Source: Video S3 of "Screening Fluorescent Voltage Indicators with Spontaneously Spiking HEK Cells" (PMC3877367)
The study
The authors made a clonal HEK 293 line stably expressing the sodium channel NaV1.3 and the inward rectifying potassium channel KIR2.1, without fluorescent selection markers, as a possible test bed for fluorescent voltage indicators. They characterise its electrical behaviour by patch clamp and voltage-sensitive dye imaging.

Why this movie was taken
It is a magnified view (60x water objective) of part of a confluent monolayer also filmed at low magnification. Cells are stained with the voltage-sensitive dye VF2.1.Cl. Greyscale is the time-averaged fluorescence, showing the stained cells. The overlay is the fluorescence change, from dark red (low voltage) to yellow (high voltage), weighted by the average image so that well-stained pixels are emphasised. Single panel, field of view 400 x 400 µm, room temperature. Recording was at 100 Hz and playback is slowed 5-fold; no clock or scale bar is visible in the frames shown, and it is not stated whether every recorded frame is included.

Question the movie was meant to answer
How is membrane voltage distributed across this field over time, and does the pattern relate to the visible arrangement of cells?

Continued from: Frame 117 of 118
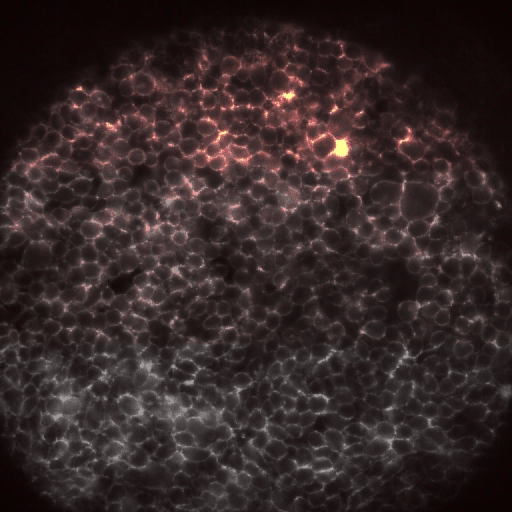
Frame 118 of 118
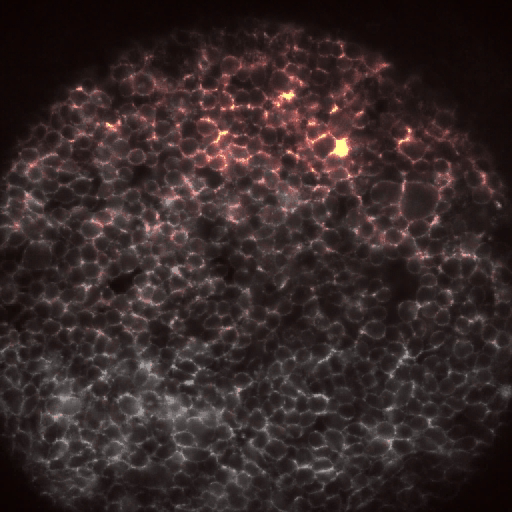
The third wave is now clearly depolarising the two large cells and their neighbours, continuing the rise under way at frame 117. In a single frame, signal strengthens on the large pair's shared border, on small cells along the outer edge, and on small neighbours just beyond the pair, including the row leading toward the late-firing region. The pair is nearly halfway to its peak and the row beyond about a quarter of the way, so the cells nearest the body lead. This fits gap-junction current charging several cells ahead of the front, with NaV1.3 probably opening in the nearest ones, but the movie ends before they fire fully.

The heavily stained body stays saturated and its surroundings remain depolarised, while the outer flank dims slightly further, as expected from ongoing repolarisation.

The recording therefore stops partway through a third passage along the same path. It shows repeated, coupled excitation turning about a point inside the field, with the segment between the late-firing region and the entry flank missing from view. That makes re-entry likely but leaves it short of proof.

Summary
NaV1.3 probably drives each cell's upstroke, gap-junction current recruits neighbours, and KIR2.1 restores low voltage. HEK 293 cells are coupled by endogenous Cx43 and Cx45 [PMC11346430], but the movie shows only voltage, so these roles are inferred.

The sheet carries three waves. The first is under way at frame 1, passing the heavily stained body and the two large cells, reaches the late-firing region by about frame 10, and has almost repolarised by frame 24. The second enters the opposite flank by frame 35, turns toward the first wave's starting side (46–50), passes the body and large cells (54–63) and sweeps the late-firing region (about 71). The third starts near frame 90 and retraces the path until the movie ends at the large cells (118).

Matching stages are 59 to 60 frames apart, or 0.6 s if every 100 Hz sample is shown. On the same assumption, the front moves at about 4 mm/s along the outer flank and about 1.3 mm/s approaching the body. Cells recover in close to the order they fired.

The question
Voltage is distributed as a broad depolarised region that turns in one rotational sense about a point in the middle of the field, with resting cells ahead and recovering cells behind (1 and 10, 35–71, 90–118). Firing times increase steadily around that point except across one band, between the late-firing group and the flank where waves enter. There about 25 frames pass before the next wave appears, presumably while it travels just outside the view. Cells in the band rise to an intermediate level twice per cycle, once from each side (about 15 and 40, 74 and 98).

The pattern relates little to visible cell arrangement. The two large cells fire with their small neighbours, and cells on both sides of the dark gaps rise together (39, 63, 98). The weak, two-step responses in the middle fit a pivot, though lower excitability there is not excluded. Staining weights the overlay, so hot spots cannot be read as higher voltage, and compression spreads faint colour along straight-edged horizontal bands, so the weakest signals need care.

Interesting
1. The steady period, retraced path and central pivot suggest a spiral wave whose core lies partly in view. The paper's low-magnification spiral movie shows that these sheets can sustain rotation about a single stable point. I find re-entry likely but unproven here, because the missing segment could hide a rhythmic trigger. Wide-field imaging of the same dish could trace the path; cutting it should stop re-entry but spare a separate trigger.

2. The band between the late-firing group and the entry flank behaves as a line of block. Signal falls progressively over several cell diameters from either side, and at its outer edge cells still appear partly depolarised when the third wave begins (about 84–90). Decaying gap-junction current into refractory cells is a likely cause, but scattered light from active neighbours could contribute. Imaging before and after a gap-junction blocker would test this.

3. The late-firing cells stay near low voltage when the entry flank fires (39, 94, 98), except at the border, yet fire fully about 30 frames later (71). They had repolarised only about ten frames before the entry flank fired, so NaV1.3 was probably still inactivated. I am moderately confident. Patch recordings with timed test pulses could measure when each cell becomes excitable again.

